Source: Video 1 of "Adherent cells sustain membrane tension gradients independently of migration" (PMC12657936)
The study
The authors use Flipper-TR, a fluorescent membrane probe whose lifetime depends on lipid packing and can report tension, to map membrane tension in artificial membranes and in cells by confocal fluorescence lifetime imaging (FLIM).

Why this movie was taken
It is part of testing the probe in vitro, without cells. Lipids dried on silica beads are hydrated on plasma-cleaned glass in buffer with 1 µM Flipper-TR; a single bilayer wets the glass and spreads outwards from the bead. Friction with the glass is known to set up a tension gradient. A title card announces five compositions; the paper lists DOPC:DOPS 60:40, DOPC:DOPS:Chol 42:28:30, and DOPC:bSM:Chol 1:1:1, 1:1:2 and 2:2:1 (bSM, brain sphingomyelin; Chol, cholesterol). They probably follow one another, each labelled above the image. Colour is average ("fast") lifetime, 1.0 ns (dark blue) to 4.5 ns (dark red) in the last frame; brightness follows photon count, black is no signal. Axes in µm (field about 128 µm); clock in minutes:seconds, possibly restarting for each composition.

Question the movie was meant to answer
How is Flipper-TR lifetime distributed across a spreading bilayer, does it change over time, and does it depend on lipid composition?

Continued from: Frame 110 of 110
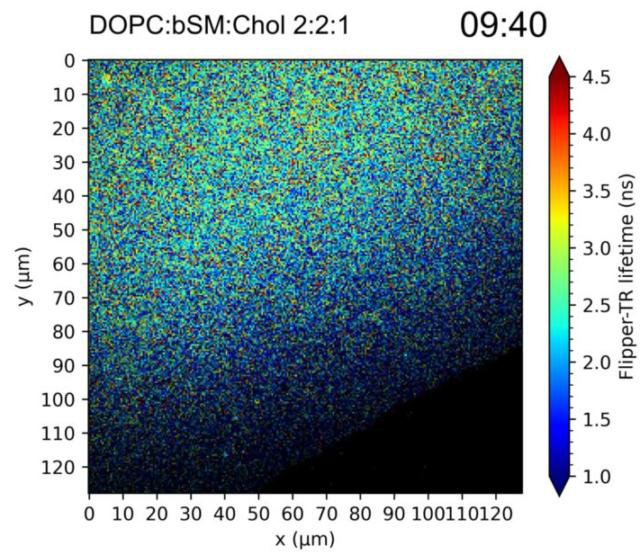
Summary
A dried lipid store, once hydrated, feeds a single bilayer that wets glass: adhesion pulls the front outwards while friction resists the flow, so tension should peak at the edge. Flipper-TR reports how tightly lipids pack around it. DOPC:DOPS crept steadily at about 1 µm per minute to 06:00, with the shortest lifetimes behind its front. Adding cholesterol raised lifetime modestly but kept this pattern; that sheet spread at a little over 2 µm per minute until 05:00. In DOPC:bSM:Chol 1:1:1 (00:00–04:40) the gradient reversed, with about 4 ns behind the front and about 3 ns deep inside. In 1:1:2 (00:00–06:20) a moving sheet kept an edge near 4 ns, while a nearly stalled neighbour read about 3.5 ns. The 2:2:1 sheet (00:00–09:40) was fastest, slowed from about 3 to 2.5 µm per minute, and again had a short-lifetime edge, about 1.5–1.9 ns. Each gradient travelled with its moving front. Tension was inferred from spreading throughout, and all five samples were already extended at 00:00.

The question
The movie answers this partly. Lifetime is graded from edge to interior, and the direction clearly depends on composition: short at the edge in both DOPS mixtures (frames 11–45) and 2:2:1 (frames 81–110), but long at the edge in 1:1:1 and 1:1:2 (frames 46–80). The DOPS gradients are noisier and less certain. Over time, the pattern moves with the front, and membrane left behind shifts by 0.1–0.2 ns towards interior values (frames 46–60, 81–109). In the three moving sphingomyelin sheets the gradient also becomes about a fifth to a quarter shallower, while the stalled 1:1:2 sheet does not change; this fits a tension difference spread over a lengthening patch. In DOPC:DOPS the whole sheet instead drifts down by about 0.1 ns without a change in gradient. The movie does not show that tension causes the gradient, because lipid sorting could mimic it and each composition appears in only one field.

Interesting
First, in 1:1:2, neighbouring sheets of the same nominal mixture differ by about 0.5 ns behind their fronts. Motion, and so probably tension, may set packing; moderately sure, since bead-to-bead composition could differ. Test: follow one sheet until it stalls, and beyond, to see whether its edge relaxes.

Second, the 2:2:1 edge reads no longer than that of the sphingomyelin-free cholesterol mixture, despite 40% sphingomyelin, and some 2 ns below 1:1:1. DOPC-rich lipid may run ahead, leaving ordered lipid behind; a guess, because the edge signal is dim, partly from its place in the field. Test: spread labelled sphingomyelin and DOPC together, map their ratio, and repeat above the mixing temperature.

Third, edges behave differently: notches close in DOPC:DOPS and 1:1:1, deep steps travel with the DOPC:DOPS:Chol front, and serrations persist on the stalled 1:1:2 sheet. Rim energy, carried defects and pinning may compete; fairly sure of the behaviours, not their causes. Test: patterned pinning sites, with edge tension measured from pore closure in giant vesicles.

